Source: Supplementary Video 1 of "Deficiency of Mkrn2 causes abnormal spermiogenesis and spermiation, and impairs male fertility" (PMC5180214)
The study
The authors delete Mkrn2 (Makorin-2, a zinc finger protein) in the whole mouse and examine the testes and sperm of knockout and wild-type males. They also compare MKRN2 levels in sperm from fertile men and from men with oligoasthenoteratozoospermia (OAT).

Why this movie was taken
It belongs to the sperm analysis. The paper cites Videos 1 and 2 together and does not say which sample is in which; this may be wild-type or Mkrn2 knockout mouse sperm, and a human sample cannot be excluded. For the mouse assay, sperm were released from the cauda epididymis into PBS for 15 min at 37 °C, placed in an 80 µm deep chamber and measured by computer-assisted sperm analysis (IVOS analyser). The movie is a single greyscale panel with bright objects on a dark background; no fluorescent marker is mentioned. It has 99 frames. Frame interval, magnification and scale are not given, and no clock or label is visible in the supplied frames.

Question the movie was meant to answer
How many sperm are in this sample, do they move, and how?

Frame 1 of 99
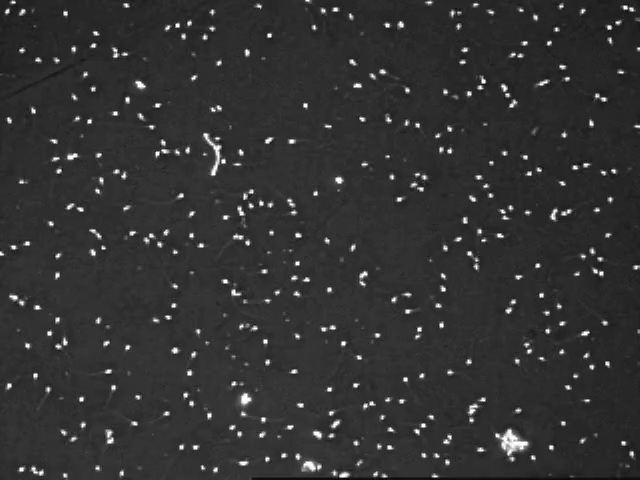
A dense suspension of sperm fills this chamber, each cell a compact head carrying condensed paternal DNA, pushed by a long flagellum. In the flagellum, dynein motors burn ATP to slide microtubule doublets of the axoneme against each other; mitochondria packed in the midpiece and glycolysis along the principal piece supply that ATP. In mice, sperm finish maturing in the epididymis and wait nearly quiescent in the cauda; dilution into warm medium normally sets the tails beating within minutes. The assay tests whether spermatogenesis delivered enough cells, and whether their flagella can drive them forward, the two functions that loss of Mkrn2 might damage.

Here several hundred heads scatter light strongly, mostly as separate cells spread across the whole field, so this sample is not sperm-poor in appearance, though without a scale or dilution I cannot turn that into a concentration. The thin flagella scatter little, and only some show as faint trailing threads, so missing tails cannot be read as tailless sperm. A few larger bright bodies are probably agglutinated sperm or other cells, and the thick curved rod is probably debris. One still frame cannot separate swimming from immotile cells, nor reveal genotype; displacement of heads in later frames will test motility.

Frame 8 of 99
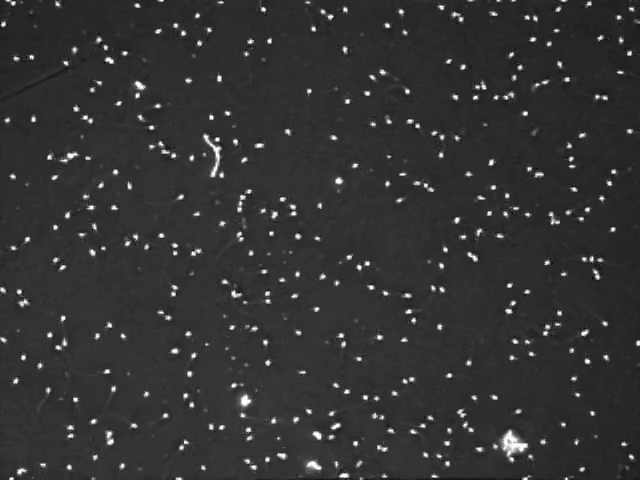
Many of these sperm are swimming: their flagella convert ATP into propagating bends, and drag on the bending tail pushes each head through the medium. Numerous heads have left their starting positions, in different directions even among close neighbours, and they step from side to side as they go, because each tail bend swings the head. The large aggregate, the curved rod and many scattered heads hold their places, so bulk flow or stage drift cannot explain this movement, and Brownian motion would be too weak to carry cells a head length or more in so few frames.

A second population is not progressing. Several heads with visible trailing tails remain where they were, their tails keeping much the same curve, so these cells are probably immotile or stuck to the chamber. This refines the earlier point about faint tails: beating flagella probably also blur out or leave focus, making still ones easier to see.

The sample therefore contains working axonemes, but this short interval gives no speed in real units and does not identify genotype.

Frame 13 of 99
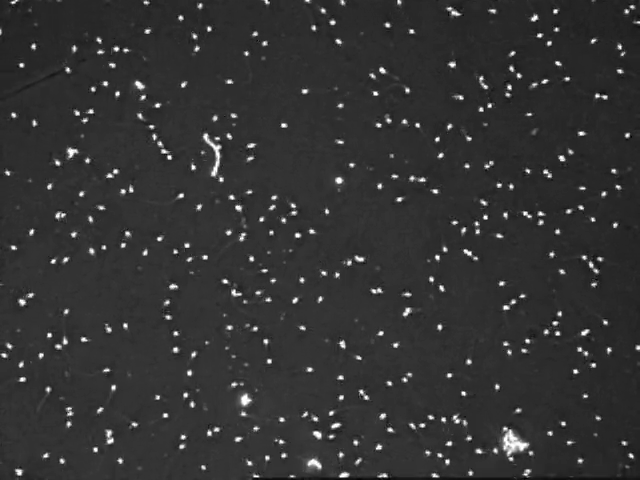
The motile sperm keep advancing, so their axonemes are sustaining repeated beats. Those I can follow cover roughly one head length here, along clear zigzags: the head swings to one side and then the other by up to about two-thirds of its own length, as expected when tail bends alternate. Heads near one another behave differently: below the curved rod, one swims past a neighbour that barely shifts, which points to differences between individual cells or their attachment, not a shared current.

Several heads that lay in a loose row have drawn into a compact group. In an 80 µm deep chamber they may simply be overlapping at different depths, so adhesion is not established. The cell with the long curved tail near the rod still has not progressed.

No swimmer that I can follow clearly shows the thrashing, sharply turning track of hyperactivation: the zigzags still add up to forward travel, though so short an interval could miss a change. In other work, bicarbonate and calcium promote hyperactivation through cAMP signalling and CatSper; standard PBS supports this poorly.

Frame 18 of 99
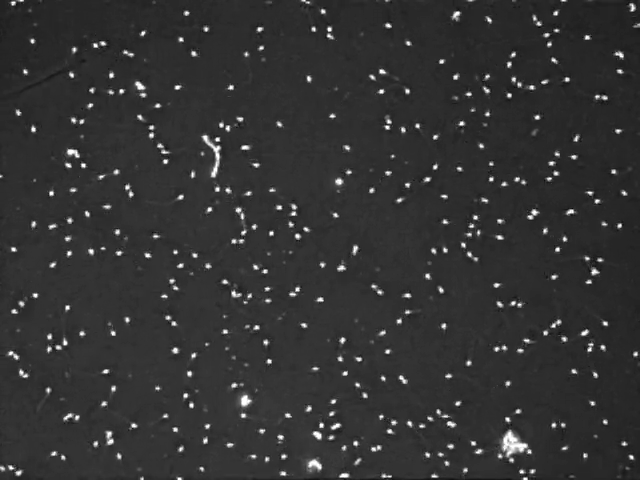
The motile sperm are still driving themselves forward, and their flagella must be beating throughout: at this scale viscosity leaves no glide, so a cell whose dynein stopped would halt almost at once. Close above the curved rod, two heads approach each other while a third moves away, so each flagellum is setting its own course.

To the left of the rod, two touching heads come apart as one swims off and the other stays. The compact trio near the centre has also rearranged. Both favour passing or brief contact over firm agglutination in these cells, although the large aggregate remains intact.

The long-tailed cell near the rod still keeps its position and tail curve. A head stuck to the glass with an active axoneme should pivot or swing its tail, so a quiescent or damaged flagellum now seems likelier than adhesion alone. The cause, and any link to Mkrn2, remains unknown.

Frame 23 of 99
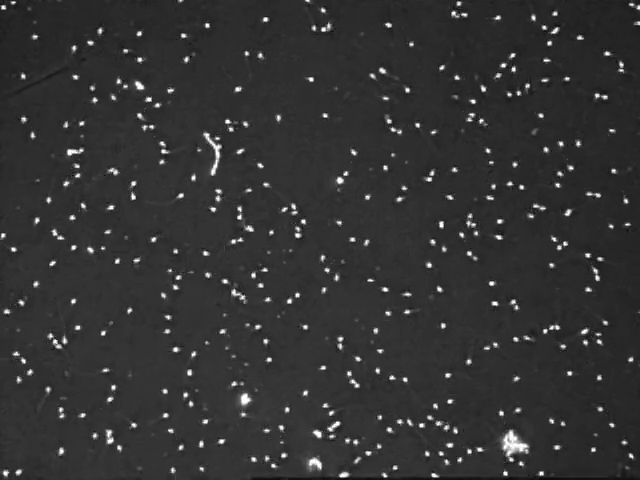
The swimming sperm keep advancing with no obvious slowing, so their axonemes are still supplied with ATP. Just below the curved rod, heads converge, overlap and appear as separate cells again, which favours passing at different depths or brief contact over adhesion. Toward the upper right, a loose arc of heads breaks up as its members take different courses. This suggests the arc was chance alignment, with neither the cells nor a current holding it together.

Progress is uneven: two heads just right of the rod creep in different directions while others nearby cover more ground. Weaker or asymmetric beating, or a path tilted out of the focal plane, could explain this.

The long-tailed cell near the rod and several other tailed heads still hold both position and tail shape, strengthening the case for inactive flagella. The large aggregate also stays intact. Motile and non-motile cells therefore coexist, but neither genotype nor a Mkrn2 effect can be inferred.

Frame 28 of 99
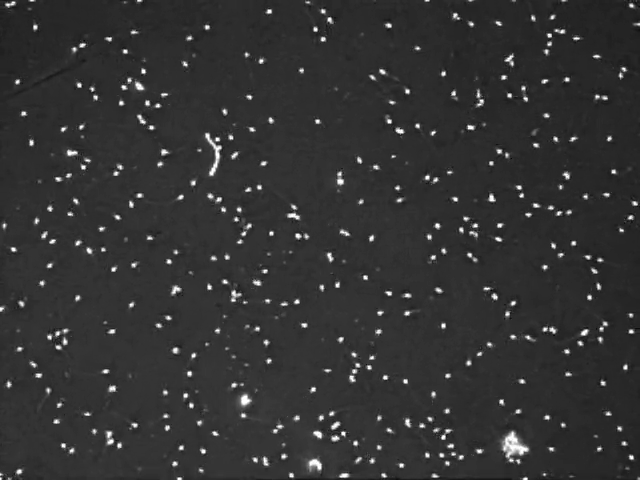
The motile sperm keep swimming at about the same pace, most advancing about one head length while their neighbours stay put. Standard PBS contains no glucose, so their dyneins are probably running on ATP made from internal reserves or substrates carried over from epididymal fluid. In other work, mouse cauda sperm in nutrient-free medium stop within 30-40 min [PMC10466171], so movement after a 15 min release would be expected; this short stretch cannot test how long the supply lasts.

Encounters now say more about adhesion. Left of the long-tailed cell, two heads meet, overlap and part. Farther left, a swimmer leaves the side of an elongated bright body that stays behind, and near the centre another head shifts across a fixed one. Contact, or passing at a different depth, is neither capturing swimmers nor dragging stationary cells along, and the large aggregate has not visibly gained cells. Surface stickiness therefore seems low in most of this sample.

The long-tailed cell and the tailed pair at upper centre still hold position and tail shape, consistent with quiescent or damaged flagella.

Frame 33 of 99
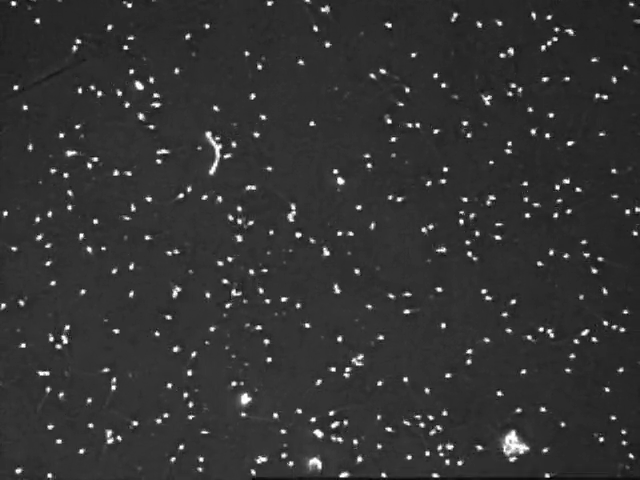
The swimming sperm maintain their propulsion, and two individuals show its character. Left of the curved rod, beside the elongated bright body, one sperm advances in nearly equal steps along an almost straight path, so its flagellum is probably bending about equally to both sides and averaging out to steady thrust. Nearby, another swims onto a head that has not moved, overlaps it and leaves along a new course while the first stays put. A slight beat asymmetry, a steric or hydrodynamic deflection, or a path at another depth could each explain the turn.

Below centre, a loose column of heads draws into a tight cluster. Earlier groupings came apart, so I read this as probable crossing rather than agglutination; later frames can test it.

The long-tailed cell, the tailed pair at upper centre and the large aggregate stay in place. The mixture of motile and non-motile cells is therefore unchanged, with no clear sign of hyperactivation.

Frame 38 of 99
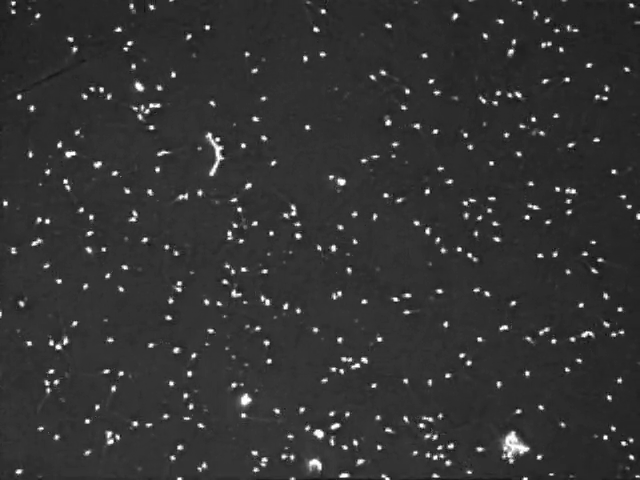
The motile sperm go on swimming independently, and the tight group below centre now answers the question it raised: it has opened into a loose row of separate heads. Those cells were therefore crossing at different depths or touching briefly, not agglutinating. Another swimmer comes up to the convex side of the curved rod and its head merges with it. This may be contact with the rod or passage above or below it; which side it leaves by will tell.

A head has also come to lie beside, or over, the head of the long-tailed cell near the rod. That cell keeps its position and tail curve. If the two really touch, the lack of displacement suggests that it is held to the glass as well as inactive, since a free, still cell should be easily pushed; passage at another depth would remove that argument. Above and left of the rod, several heads gather around one that has barely moved, probably another passing encounter.

The tailed pair at upper centre and the large aggregate also stay put. Most swimmers keep their usual zigzag advance, so nothing here indicates energy failure or hyperactivation.

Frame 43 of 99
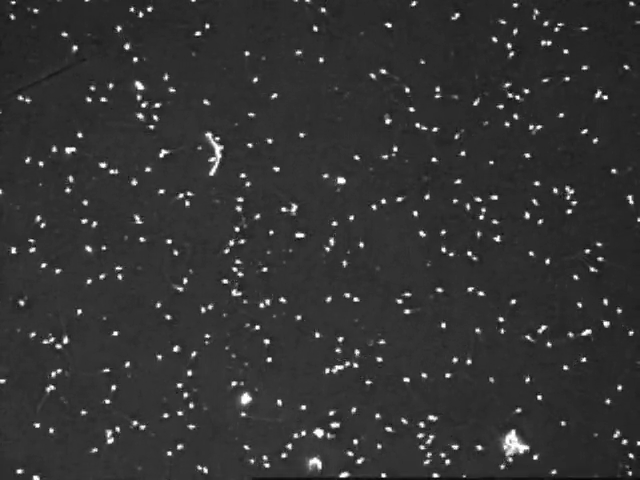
The motile sperm maintain their propulsion, and the one that merged with the curved rod shows how little the rod hinders it: its head emerges on the concave side, opposite to where it entered, having kept roughly its earlier pace. It therefore passed over or under the rod at another depth, with neither capture nor deflection. The gathering above and left of the rod has loosened too, several heads having separated while some, including the one that barely moved, remain.

Two swimmers pass close beside the head of the long-tailed cell. Both are visible at once, and they then part, one going on upward and the other downward, while the long-tailed cell holds its position. They did not stick to it, and they did not shift it, so it is either held to the glass or lies at another depth.

The tailed pair at upper centre and the large aggregate stay fixed. Active and inactive flagella thus continue side by side, with no sign of a sample-wide slowdown and nothing that separates a Mkrn2 effect from ordinary variation among cells.

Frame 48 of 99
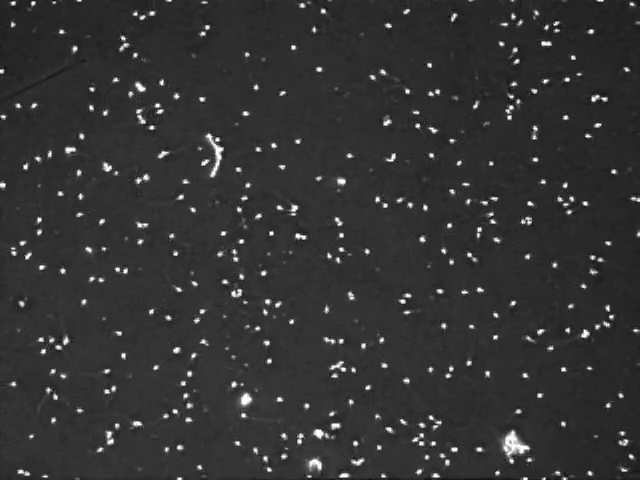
The motile sperm keep generating thrust, and the one that passed across the curved rod now swims clear of its concave side. A gap opens within a few frames and its pace matches that of free swimmers, so the rod did not hold it. Its head rocks from side to side the whole way, as alternating tail bends would make it do. In other work, swimming sperm often linger at or follow solid surfaces; this cell did not, which again suggests that it crossed at a different depth.

Encounters elsewhere remain brief. Two heads in the left half of the field, well below the elongated bright body, meet, overlap and become distinct again. Nearer that body, three heads draw into a compact group that has not yet reopened, so overlap in depth and adhesion both remain possible there.

The long-tailed cell and the tailed pair at upper centre still hold position and tail shape, and the large aggregate stays put. Active and inactive cells persist together, without visible slowing or clear hyperactivation, and genotype remains unknown.

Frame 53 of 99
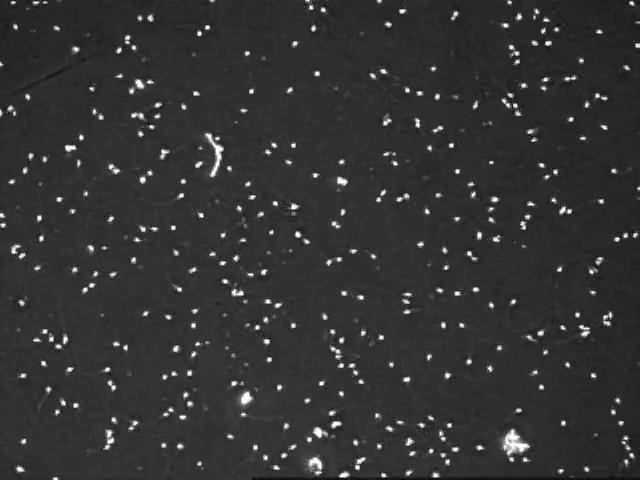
The motile sperm continue to swim independently, and the cell that crossed the curved rod draws farther from its concave side at an ordinary pace, its head still rocking at nearly every frame. Just below the middle of the field, two overlapped heads part in opposite directions. Farther down, a compact cluster spreads into a staggered line, so cohesion between these cells is weak or absent.

Below and right of centre, one sperm advances toward a head that stays fixed, its path wavering from side to side. Bending flagella swing the head as they push it, which probably explains the waver. Most swimmers show it, with a sideways reversal about every second frame; that is close to the sampling limit, and without a frame interval it gives no beat frequency.

Not far above it, a tailed cell keeps its head still and its tail nearly straight while neighbours move. The tailed pair at upper centre also persists. In other work, ATP-starved axonemes can lock bent in rigor, while inhibited ones may lie straighter; tail shape alone cannot identify the cause here.

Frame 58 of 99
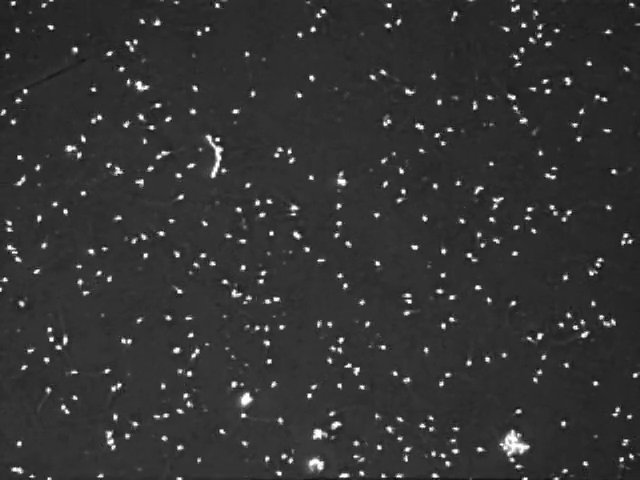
The motile sperm are still swimming independently, and their repeated meetings mostly leave them free. In the upper right, a compact group draws out into a diagonal row. Just below the middle of the field, another cluster tightens and then reopens within this short interval, as independently steered cells would. Below and right of the curved rod, a head emerges from beside a fixed, V-shaped bright body and steps away without moving it, so this body is not trapping that swimmer.

Two new contacts begin. A swimmer runs up against the stationary elongated bright body above and left of the rod and merges with its near side; whether it stays is open. Another comes close to the rod's convex side. The cell that crossed the rod earlier is now well clear, at an ordinary swimming pace.

The long-tailed cell, the tailed pair and the straight-tailed cell remain still, consistent with inactive flagella. Mouse sperm carry a hooked head, but these heads are too poorly resolved to show one, so species as well as genotype stays open.

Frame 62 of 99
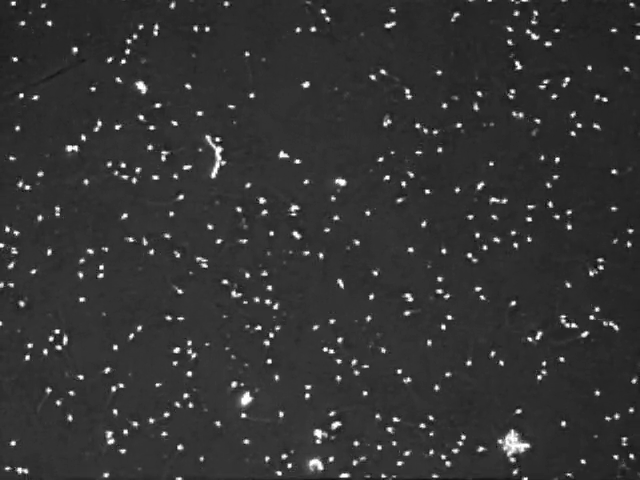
The motile sperm keep swimming under their own power, and the elongated bright body above and left of the curved rod shows two outcomes of meeting a stationary object. On one side, a head moves off in steps that shift alternately to either side of its path, as alternating tail bends would rock it. On the other, the swimmer that ran into the body stays in contact, its outline swinging around the body's edge, so its flagellum is probably still beating. This could be slow passage or the start of adhesion.

At the rod's convex side another head comes into contact and begins to merge with it, as in the earlier crossing. Left of the rod, a compact group opens into a loose scatter of separate heads within a few frames. Above and right of the rod, two others have just come together, probably another passing encounter, though their separation is not yet seen.

The long-tailed cell and the tailed pair remain still, and the large aggregate stays in place. Active swimmers show no obvious slowing, so their axonemal ATP supply still seems adequate; genotype remains undetermined.

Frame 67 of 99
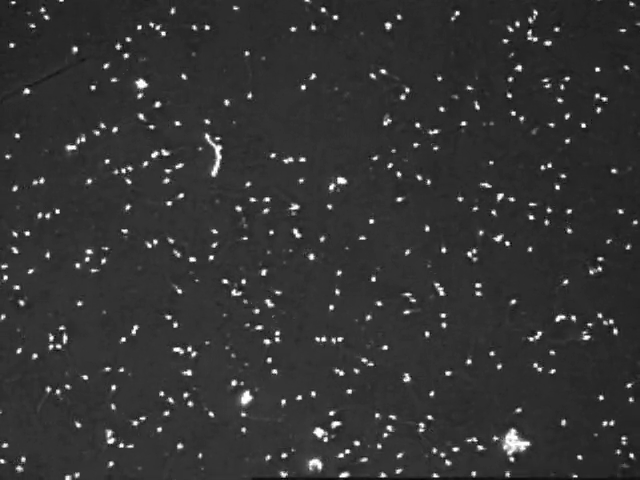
The motile sperm keep steering independently. The two heads that had come together above and right of the curved rod now lie apart, so that meeting was a passing encounter, as expected. Left of centre, below the rod, two overlapping heads draw out into a short line and then move apart. Just below the middle of the field, another close pair opens over successive frames until the heads are well separated. Most meetings thus leave no bond, or the cells never touched because they swam at different depths.

The elongated bright body above and left of the rod is different. A head separates from its lower end, yet the body left behind is larger than before its encounter, as if at least one swimmer has stayed on it. The head at the rod's convex side has now merged fully with the rod.

Farther below, several heads form an almost straight row. They reached it separately, so chance alignment is likelier than cohesion. The long-tailed cell, the tailed pair and the straight-tailed cell remain still. Continued progress with no obvious slowing implies that ATP still supports the active axonemes, while the inactive flagella show no recovery.

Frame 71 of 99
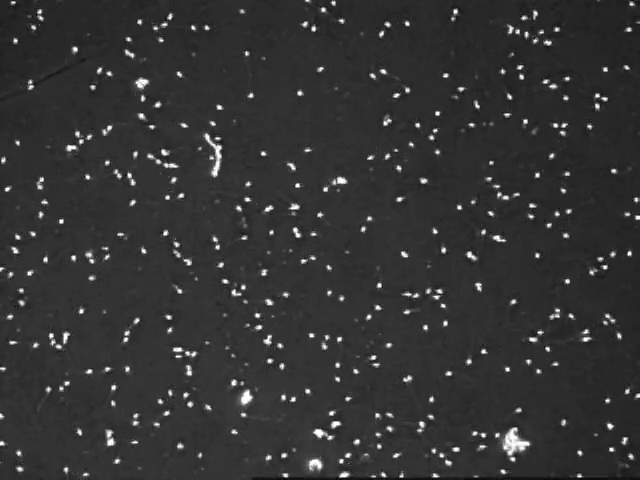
The motile sperm keep swimming as independent cells, and the nearly straight row below centre, which I read as chance alignment, now breaks up. It first loosens, then its members move off in different directions, so they were not joined. In other work, wood mouse and deer mouse sperm can hook or adhere into groups that swim together [PMC4123693]; no such cooperative train is visible in this field.

The head that merged with the curved rod from its convex side reappears on the concave side, so a second swimmer has crossed the rod, probably at another depth. Below and left of the rod, two overlapping heads draw out and part. Just left of centre, a head passes over a barely moving one and both reappear separately.

The elongated bright body above and left of the rod now shows a second lobe, which shifts outward without leaving. A swimmer probably adhered there, one exception to the weak adhesion seen elsewhere. The long-tailed cell and the tailed pair hold position, and the large aggregate stays put. Neither recovery of the still flagella nor obvious slowing of the active ones appears, and genotype remains unknown.

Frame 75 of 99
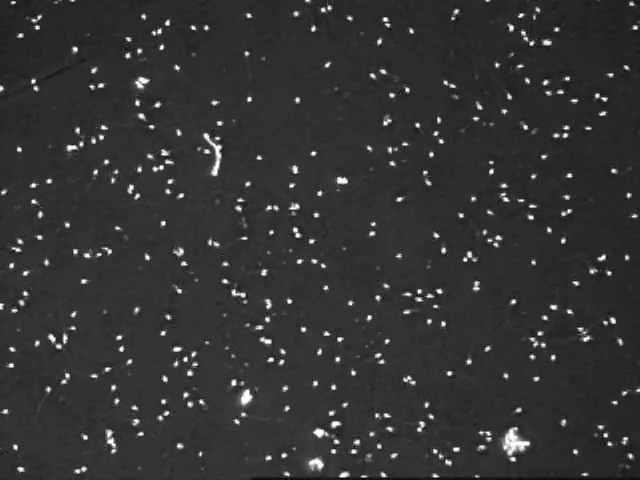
The swimming sperm still produce thrust as independent cells. In the lower left, a head emerges from beside a fixed pair of heads and moves down alongside another swimmer, leaving the pair in place. The pair may be adherent or dead cells, but it did not hold this one.

Just to its right, a curved row of three heads opens as one advances away from the other two, rocking sideways as it goes. The swimmer that crossed the curved rod wavers on its concave side, briefly touches it again, then shows a gap, so it stays near the surface longer than the first crosser did. Left of centre, two others close into one compact spot, probably crossing. Such crossings matter to the assay, because tracking software can swap or lose cells in so dense a sample, biasing its motility and velocity values.

The second lobe on the elongated bright body above and left of the rod is still attached. A short-tailed head left of centre holds its place and tail direction, as do the long-tailed cell and the tailed pair, so inactive flagella persist beside active ones. Genotype remains unknown.

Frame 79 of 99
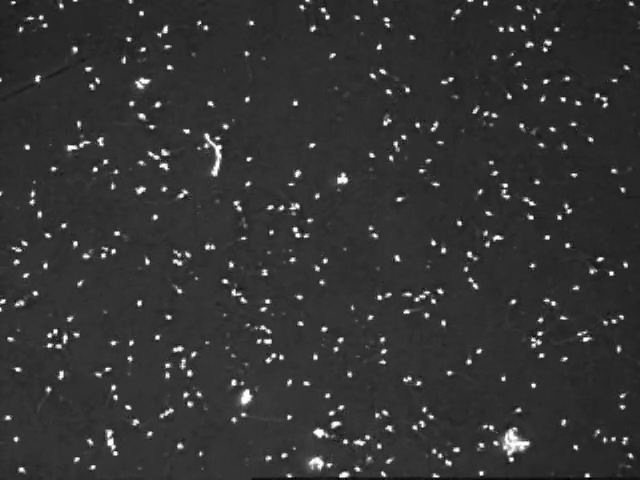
The motile sperm keep swimming as independent cells. In the lower left, the fixed pair of heads holds its place while two swimmers shift about beneath it and a third comes in from the left to lie alongside, so active and inactive cells merely overlap there.

Left of centre, a compact spot opens step by step into about four separate heads, while just right of it two heads merge and then reappear apart, so firm agglutination remains unlikely for these cells. Closer to the curved rod, two heads have drawn into one spot, probably crossing. The swimmer on the rod's concave side has moved along to its upper arm and still lies close to it. Its stay is longer than simple crossing needs, so brief surface following, known in other sperm, is possible here.

The elongated bright body above and left of the rod keeps its second lobe, now clearly a separate elongated piece in contact with the first. The short-tailed head and the tailed pair hold position and tail direction. Active axonemes show no obvious slowing, and nothing new bears on genotype.

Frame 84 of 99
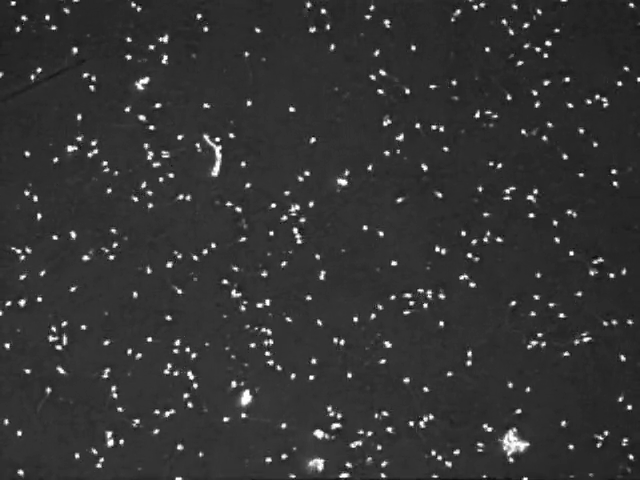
The motile sperm still steer independently, and the close encounters nearest the curved rod now resolve. One compact spot below and left of it opens step by step into about four separate heads, and an adjacent elongated spot splits into two. Thrust from each flagellum therefore parts these cells, or they were merely overlapping in depth, as expected from the last note.

Farther below, two heads close up, overlap and reopen while a neighbouring cluster spreads, leaving a loose diagonal row. Its members arrived along separate paths, so alignment by chance is likelier than cohesion. The swimmer beside the rod's concave side leaves too, passing a faint fixed spot and standing clear of the rod. It can be followed from step to step, so its stay near the rod was temporary.

The piece added to the elongated bright body swings outward and remains joined. The short-tailed head amid the swimmers keeps its place and tail direction, and the tailed pair at upper centre and the large aggregate also hold. Swimmers show no obvious slowing, so active and inactive flagella persist together, with genotype still undetermined.

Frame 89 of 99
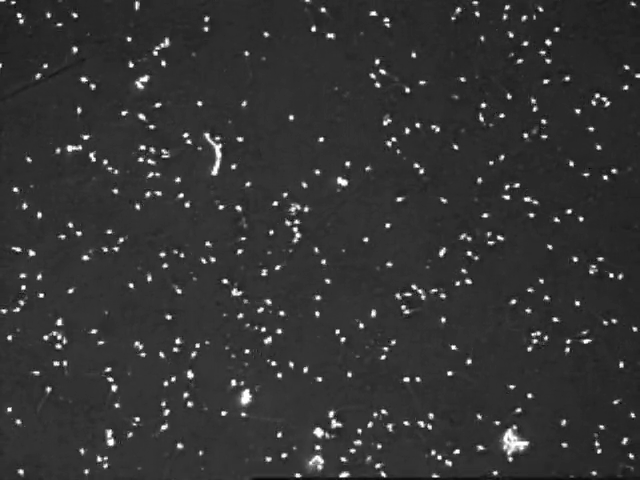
The active sperm keep steering independently, and the loose diagonal row below centre breaks up again as its heads spread apart, supporting chance alignment. Below and left of the curved rod, two touching heads separate step by step, while a neighbouring group draws together and then reopens, so lasting adhesion still seems unlikely for these cells. Right of centre, a curved line of heads reorganises into a looser ring-like group, probably another transient crossing.

Around the short-tailed head, the cells show graded performance. That head and one below it stay fixed. A neighbour to its left rocks from side to side but still advances at a normal pace or better, so rocking by itself does not mean weakness. Another, above it, creeps at about half the usual pace; its axoneme may beat too weakly or unevenly for efficient thrust, or it may swim partly in depth. Counting moving cells alone would miss such differences in propulsion.

The piece added to the elongated bright body no longer shifts, as if its flagellum were now stalled or pinned. The tailed pair and large aggregate stay put; the fast swimmers show no obvious slowing, and genotype remains unresolved.

